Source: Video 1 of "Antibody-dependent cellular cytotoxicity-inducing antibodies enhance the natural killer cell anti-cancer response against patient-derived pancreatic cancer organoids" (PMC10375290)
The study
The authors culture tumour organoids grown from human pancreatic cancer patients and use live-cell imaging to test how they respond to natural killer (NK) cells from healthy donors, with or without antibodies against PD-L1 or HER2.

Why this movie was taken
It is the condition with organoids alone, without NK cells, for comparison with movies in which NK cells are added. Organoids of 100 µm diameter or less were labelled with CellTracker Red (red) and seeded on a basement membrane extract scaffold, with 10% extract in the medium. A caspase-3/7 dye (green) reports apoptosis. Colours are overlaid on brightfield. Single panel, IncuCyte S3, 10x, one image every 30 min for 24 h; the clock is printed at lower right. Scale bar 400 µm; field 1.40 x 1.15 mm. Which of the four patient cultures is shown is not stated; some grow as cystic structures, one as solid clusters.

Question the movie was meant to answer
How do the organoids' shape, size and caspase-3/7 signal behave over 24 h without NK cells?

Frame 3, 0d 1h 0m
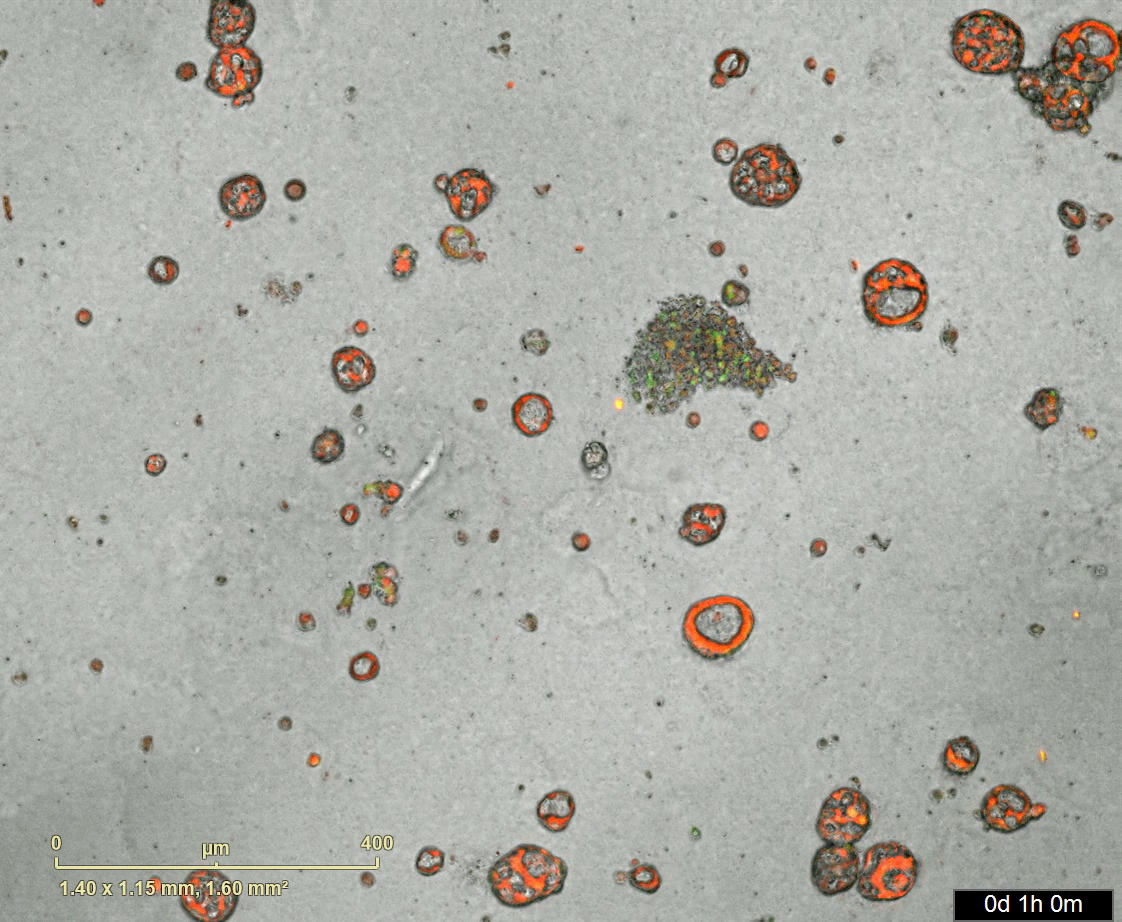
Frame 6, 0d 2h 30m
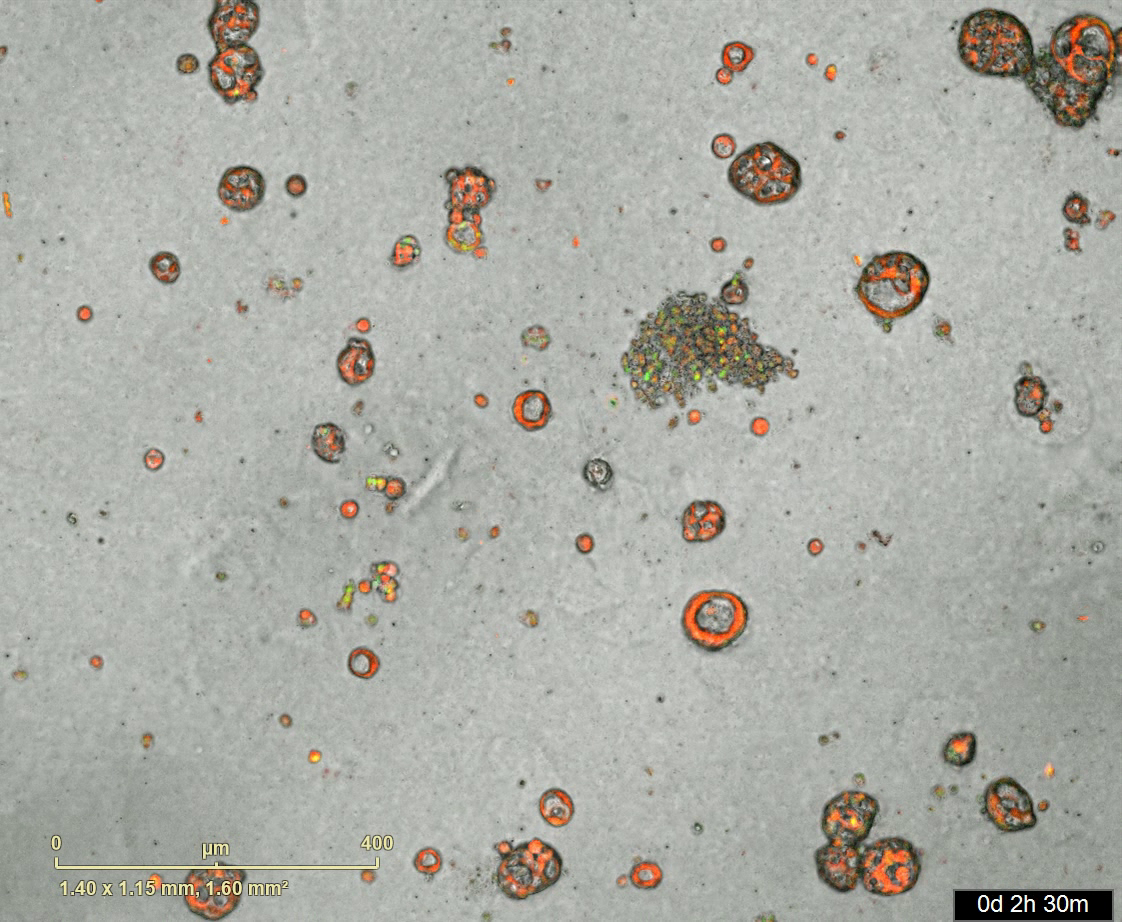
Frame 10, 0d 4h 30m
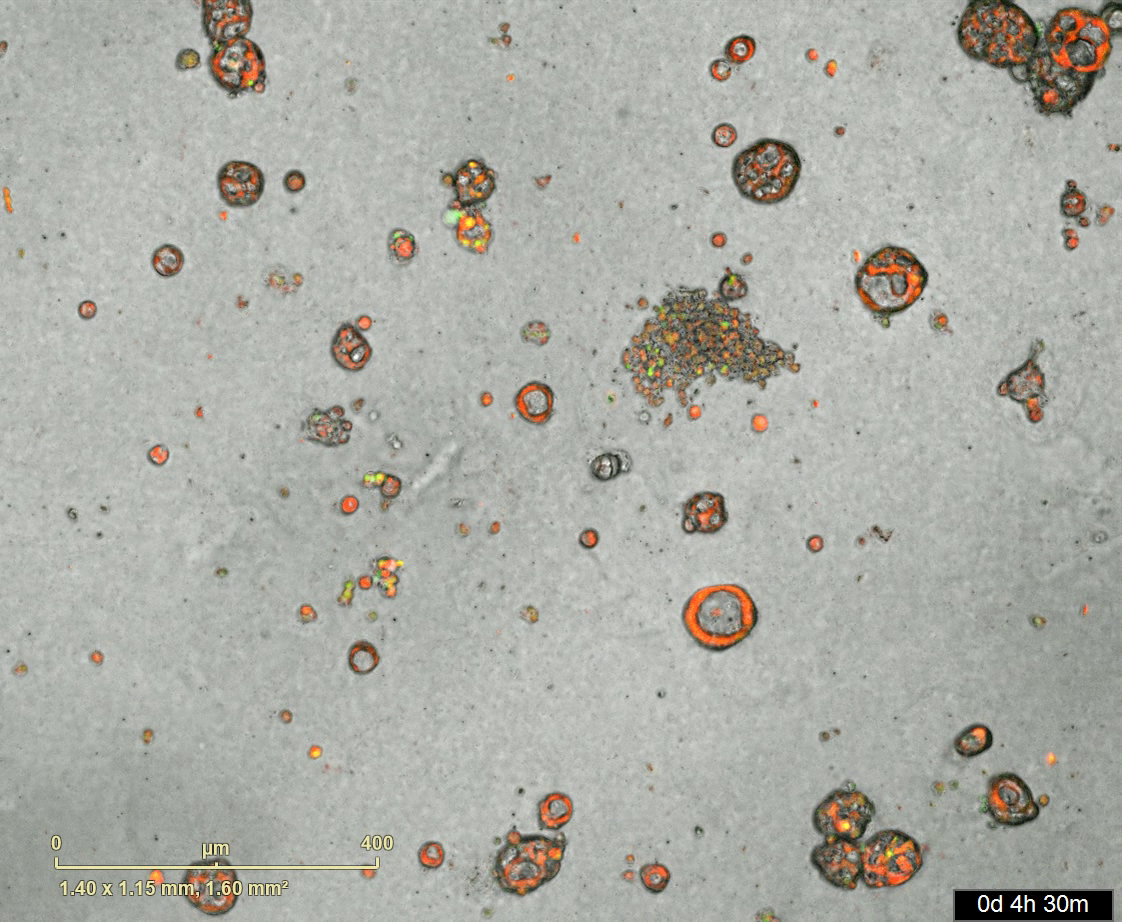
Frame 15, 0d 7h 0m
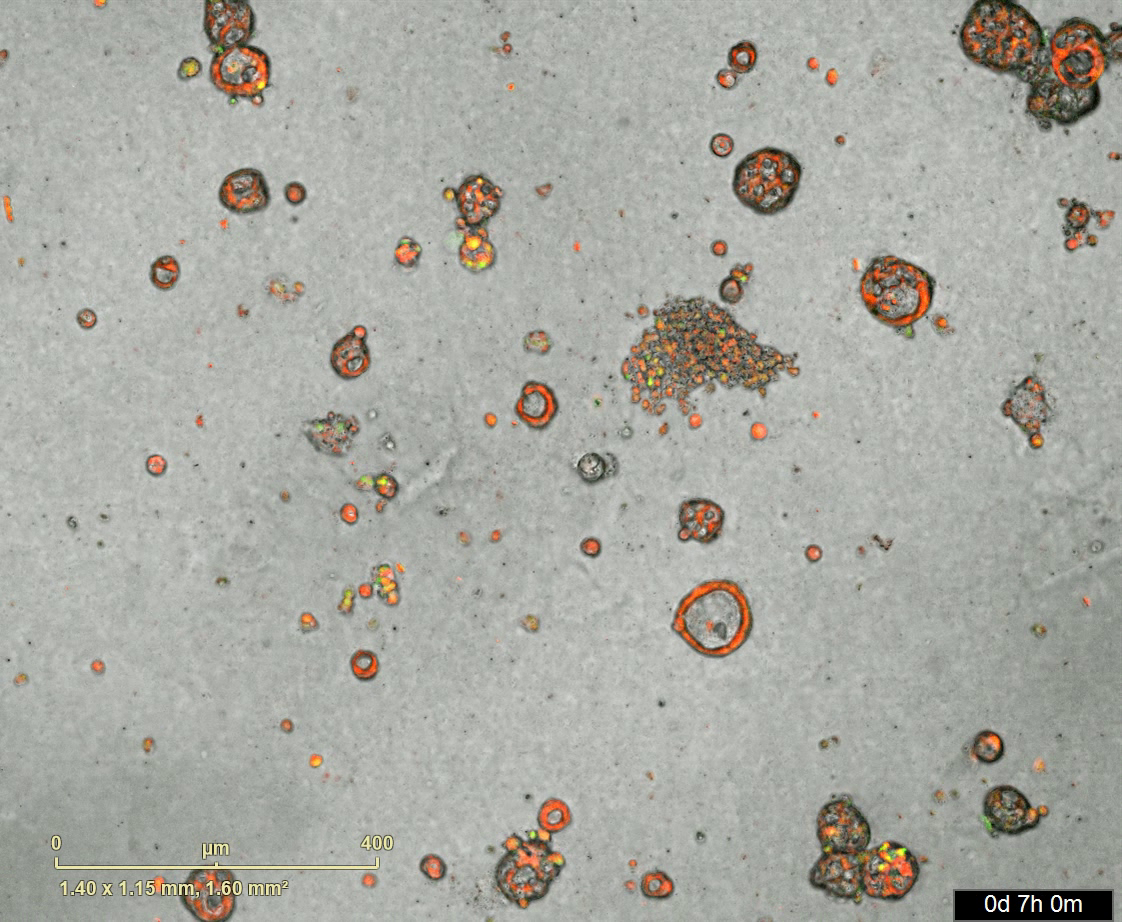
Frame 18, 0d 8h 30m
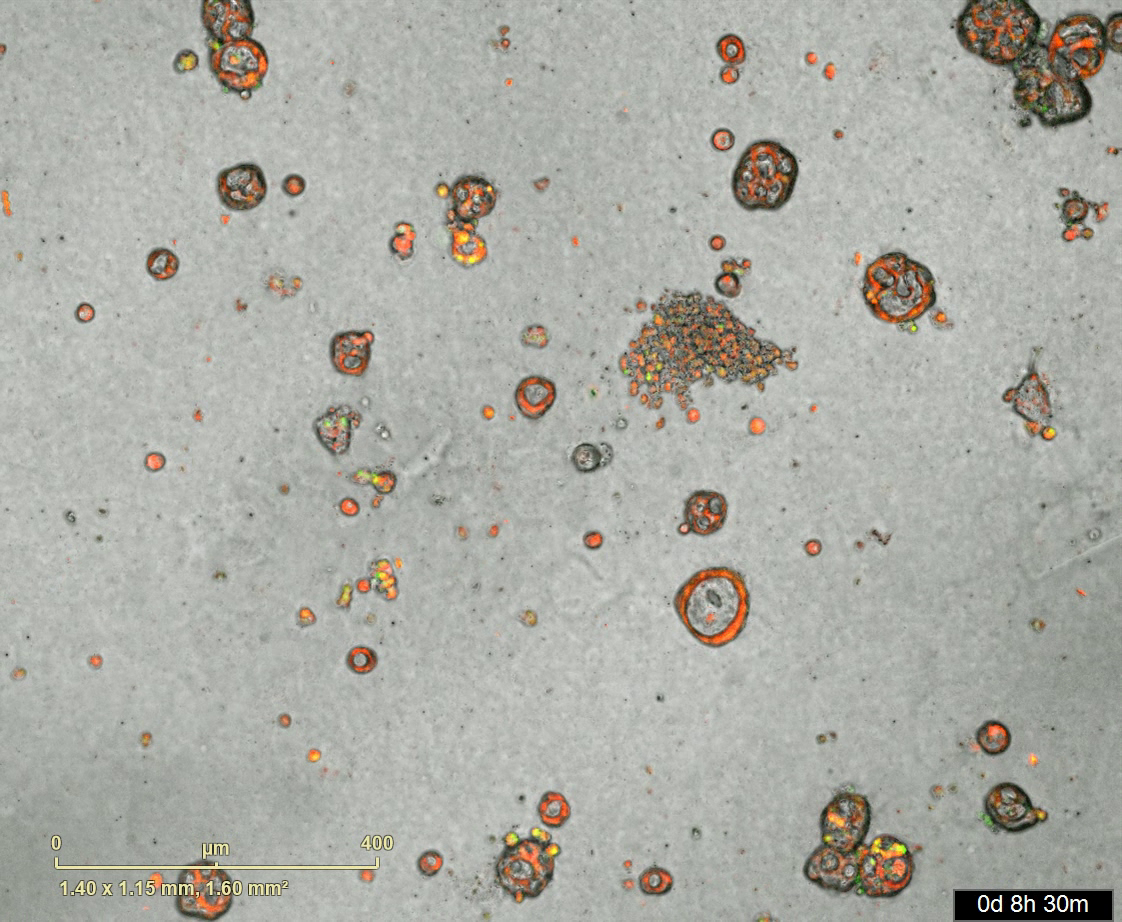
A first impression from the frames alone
Cells sit outside the wall hours before they become caspase-positive. Seen: CellTracker-bright, caspase-negative small cells lie outside the wall from about 1.5-2.5 h, and caspase-positive bodies appear there from about 5 h to 8.5 h. The rim cell of the two-compartment organoid becomes caspase-positive by about 7.5 h. Established: in other epithelia live cells can be extruded first and die later. Inference: expulsion or failed integration precedes apoptosis here, so rim death in the no-NK baseline may be a consequence of exclusion rather than its cause. Seeded cells that merely stuck to the surface remain possible.

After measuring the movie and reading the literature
Some organoid cells sit outside before dying
In one movie of pancreatic tumour organoids without killer cells, four hand-picked cells were first seen outside an organoid or straddling its wall without detectable death signal and turned positive 1 to 6 hours later, but none could be traced to the wall, and in three other organoids the signal began inside.

Origin and cause cannot be tested with these files. What can be tested is order: is a cell outside before its caspase signal appears?

For four hand-picked cells in Video 1, yes (4 of 4). At the bottom-centre organoid, cell A is outside at 1.5 h and positive at 7.5 h; B appears straddling the wall at 2.5 h and is positive at 3.5 h; C appears at 4 h and is positive at 5.5 h. A fourth, missed by the first reader, sits on the tip of an organoid's knob at lower right, is free by 2 h and positive at 7.5 h, though a lower threshold brings this to 4.5 h. All four were chosen because they turned green, so this gives no rate. Delays of hours hold for two of four, one of which depends on the threshold.

The two-compartment organoid fits poorly. Its rim cell is outside from the first frame and its signal starts around 2-2.5 h, not 7.5 h.

Other measurements go against a general rule. In three organoids the signal begins inside or in the wall. In two of these an outside cell stays near background meanwhile: to frame 22 at top left, and to frame 7 left of the aggregate, after which the green wall overlaps it. Nine of eleven isolated red objects never turn positive in 24 h. One loose cell attaches to an organoid and flattens into its wall without signal. Being outside is neither needed for death nor, here, enough for it.

None of the four cells was traced to an intact wall position. Organoids had been sheared three days earlier, and loose cells lie in the first frame. One plane every 30 min cannot separate sticking from leaving. Caspase activity below detection could explain the short delays. Video 2 has one similar cell, but NK cells touch it; the Video 4 crop gave none.

The paper pictures the endpoint: Fig. 1C shows this organoid ringed by green bodies at 24 h, and Supplementary Fig. 4B appears to show the top-left organoid. The passages, figures and captions I read do not discuss order. Live basal extrusion with later survival or death is known in pancreatic cancer cysts.

Delayed caspase activation is seen in four cells; expulsion as its cause is unproven. This is at most a new case of a known behaviour, and a caution that rim signal in this field mixes several cell histories.

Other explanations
1. Live extrusion then delayed apoptosis (about 20% as the main route). For: B appears in the wall outline between frames 5 and 6; the knob cell separates by frame 5 and is positive at frame 16. Against: 0 of 4 traced to an intact wall position; one plane every 30 min cannot exclude arrival from above or below; B's delay is two frames and the knob cell's falls to 2.5 h at the lower threshold.
2. Loosely stuck seeded cells that die later (about 40% as the main route for A and the two-compartment rim cell). For: loose cells in the field, the two-compartment rim cell outside at time zero, A appearing as a pair beside the wall. Against: B is not seen outside before it is at the wall; most isolated objects do not die.
3. Apoptosis begins first, below detection, and drives exit (about 25% for B and C, 15% for the knob cell, 10% for A). For: short delays, marginal knob-cell values from frame 7, display-scaled overlay, signal in other walls. Against: A stays near background for over five hours.
4. Focus or display artefact (about 10%). For: many small objects gain red over the first frames, so first appearance may partly be focus. Against: the green rise is local.
Not exclusive, so figures do not sum to one.

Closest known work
Nearest: PMC4337653 (passages opened). HPAF II human pancreatic cancer cysts extrude live cells basally; 28.6% of basally extruded cells remained alive through a 12-h video, and live extruded epithelial cells normally die later by anoikis. Same: pancreatic cancer cysts, live cells on the outer side, later death for some. Different: cell line and proven extrusion. Left as new: only that four cells in a patient-organoid movie show a 1-6 h interval before a caspase dye turns on, with origin unproven.
PMC8664939 (passages opened): KRas-transformed zebrafish epidermal cells exit basally and many then die unless p53 is lost. Different system.
PMC6030118 (passages opened): MDCK cysts release caspase-negative and caspase-positive cells at the outer side. Different cause.
PMC12571905 (abstract opening only): crowded live epithelial cells extrude and then die.

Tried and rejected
Automatic search for isolated objects picked up debris and the aggregate; replaced by a hand-picked list with jumping tracks discarded by eye and re-measured in a tighter window. A rim-versus-isolated death rate was rejected because rim cells were selected by outcome. My first statement that the outside cell left of the aggregate stays red was narrowed to frames 1-7 after measurement. Green bodies near the organoid above the aggregate were not used: the loose cell there stays red beside a green cluster. Yellow area over the field rises from 555 to about 2,500 pixels, which does not separate wall from rim.

